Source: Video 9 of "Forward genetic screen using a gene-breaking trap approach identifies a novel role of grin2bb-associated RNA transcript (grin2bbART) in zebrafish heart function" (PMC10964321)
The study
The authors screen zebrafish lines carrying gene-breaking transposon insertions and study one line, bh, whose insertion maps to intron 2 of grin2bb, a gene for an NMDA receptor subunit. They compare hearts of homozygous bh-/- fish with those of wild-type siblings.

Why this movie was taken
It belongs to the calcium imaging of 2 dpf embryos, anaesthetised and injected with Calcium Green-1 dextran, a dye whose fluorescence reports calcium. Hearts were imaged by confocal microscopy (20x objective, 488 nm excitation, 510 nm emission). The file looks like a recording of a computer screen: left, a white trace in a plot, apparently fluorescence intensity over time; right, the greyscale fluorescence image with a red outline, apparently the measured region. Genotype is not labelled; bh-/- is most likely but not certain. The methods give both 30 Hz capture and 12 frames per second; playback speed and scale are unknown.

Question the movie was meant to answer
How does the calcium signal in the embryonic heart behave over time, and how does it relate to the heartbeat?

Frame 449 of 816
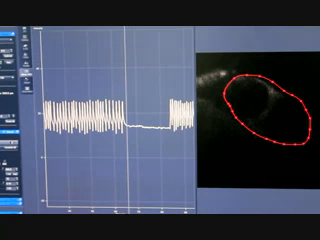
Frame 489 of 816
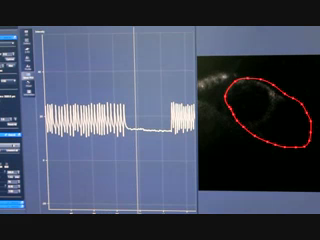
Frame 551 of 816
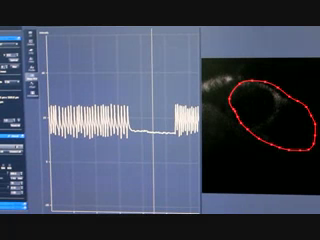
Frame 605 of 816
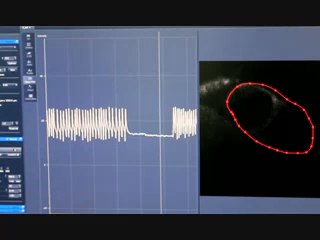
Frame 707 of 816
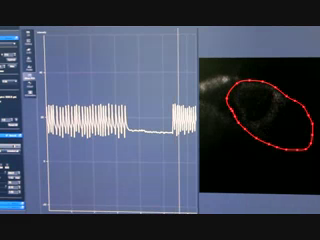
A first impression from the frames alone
Abrupt long arrest, with no failing beats before it and full-height beats on return. Seen: a train of about 26 beats ends with a full-height spike. The chamber then rests as a thin, dim ring around a wide lumen for about 17 average beat intervals, with no small, local or escape transients. The trace restarts with spikes of about full height. Known: contraction-calcium coupling that is failing, or calcium overload, usually gives shrinking, alternating or spontaneous transients. Inference: the muscle stayed excitable and the trigger was lost upstream (pacemaker stop or inflow exit block). If it recurs in bh-/- and not in siblings, this is an intermittent pacemaker or conduction defect, not a weak-muscle defect.

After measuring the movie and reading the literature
Heart stops cleanly, then restarts at full strength
In one filmed pause, a young zebrafish heart, probably a mutant, went silent for about 17 beat-lengths and then restarted at full height and faster; the source paper already reports and plots such pauses, and whether the start signal or something else failed was not tested.

What cannot be settled comes first. This is 1 pause in 1 heart of unlabelled genotype. No voltage record, pacing test or sibling pause count is available, so the cause is untested.

The pause itself is real. The ring of muscle pulses, then stays wide, thin and dim from about frame 450 to 675 of Video 9. Video 8 is a cleaner copy of the same recording: small wiggles in its resting brightness match the plotted Video 9 trace (detrended r=0.94). It is not a repeat, but it allows better measurement. The gap is 17.1 average intervals, after 54 beats rather than the 26 visible in the plot. Spikes neither shrink nor alternate beforehand and return at full height. One of 17,010 local values passed 4 SD during the silence; events below about 16% of local beat height, or very brief ones, could be missed. Beats afterwards are 27% closer together (16 intervals against 53, p=5e-8), but slowing before the pause is not significant.

Was the trigger lost upstream? A change in chamber shape precedes 36 of 36 late beats, before the ring has brightened, against 47.5% at random times. It is absent in all 81 pause frames and present before the first restart beat. If it is filling by the upstream chamber, both chambers were still and restarted in order. But a clearer movement sign, the ring dipping below its resting level, precedes only 14 of 36 beats and not the restart beat. The shape change may simply be the start of the same beat. I therefore put upstream failure at about 55%. An anaesthetic, laser or reflex pause is about 25%; the Methods give a tricaine figure of 4 mg/mL. Atrioventricular block is about 12%.

The source paper already has the observation. It reports pauses of 10 s to a minute and no calcium signal during them. Figure 8G plots a bh-/- trace with tall spikes either side of a flat line, and Figure 2B an adult ECG pause. DataSheet3 has nothing on it. The authors read the arrhythmia as calcium mishandling and, in the passages found, do not discuss a pacemaker origin. The nearest method paper opened, PMC4335124, used the same dye plus atrial pacing to prove a pacemaker defect in a steadily slow mutant; PMC9642998 found sinus arrest in adult gene-break lines. What is left as new is a modest, unproved reading of one pause, and the fact that Videos 8 and 9 are one heart.

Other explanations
(1) Anaesthetic, laser, injection, reflex or low-oxygen pause, with or without the mutation: about 25%. For: the heart-rate Methods give 4 mg/mL tricaine and calcium imaging used anaesthesia 'as described above'; one movie, no matched pause count. Against: pauses reported in 3 dpf bh-/-, none in the one plotted wild-type trace. This says why the trigger stopped and partly overlaps with the best reading.
(2) Atrioventricular block with the atrium beating: about 12%. Against: no shape change in 81 pause frames and no atrial activity marked in the adult ECG pause. Raised from my first estimate because the shape change may not be upstream filling and the chambers are unlabelled.
(3) Transient calcium release or entry failure in working muscle with the trigger still firing: about 5%. For: the paper reports low ryr2b and atp2a2a. Against: no graded beats, immediate full-height return. Needs voltage imaging.
(4) Splice, frozen frames or focus loss: about 3%. Against: frame noise continues (minimum difference 4.4 in Video 8), the ring stays visible, and image and plotted trace agree.

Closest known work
PMC10964321 (source, opened): the same pauses, calcium silence and ECG pause; does not argue where the failure lies in the passages found. PMC4335124 schneckentempo (opened): nearest in method, with the same dye at 72 hpf; each atrial calcium wave is followed by a ventricular one (15 of 15) and atrial pacing restores rate, so a pacemaker defect is proved; differs in steady slow rhythm, where the passages read report no long pauses. PMC9642998 (opened): gene-break lines with sinus arrest by ECG in old adults, also 1 of 20 old wild types; no embryonic calcium pause in the passages read. PMC3473062 zebrafish pacemaker cells (opened; nothing on pauses returned). reggae mutant: a lead from memory, not found. Left as new: only the unproved upstream reading of this one pause, and the finding that Videos 8 and 9 are one recording.

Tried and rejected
Video 8 as a replicate: rejected, same recording. Slowing before the pause: p=0.21 for all 53 intervals, p=0.13 for the last 12. Ring dip below rest as an upstream-filling marker: only 14 of 36 beats, not the restart beat. First shape test did not separate shape from ring brightness; repeated with both patterns fitted and a random-time control. First block search was spoilt by border pixels; redone. Raw right-half mean of Video 9 is dominated by camera drift; replaced by registration. Lower-right chamber unreadable in Video 9; read in Video 8. Peaks at x=551, 617 and 761 in the averaged trace were false.

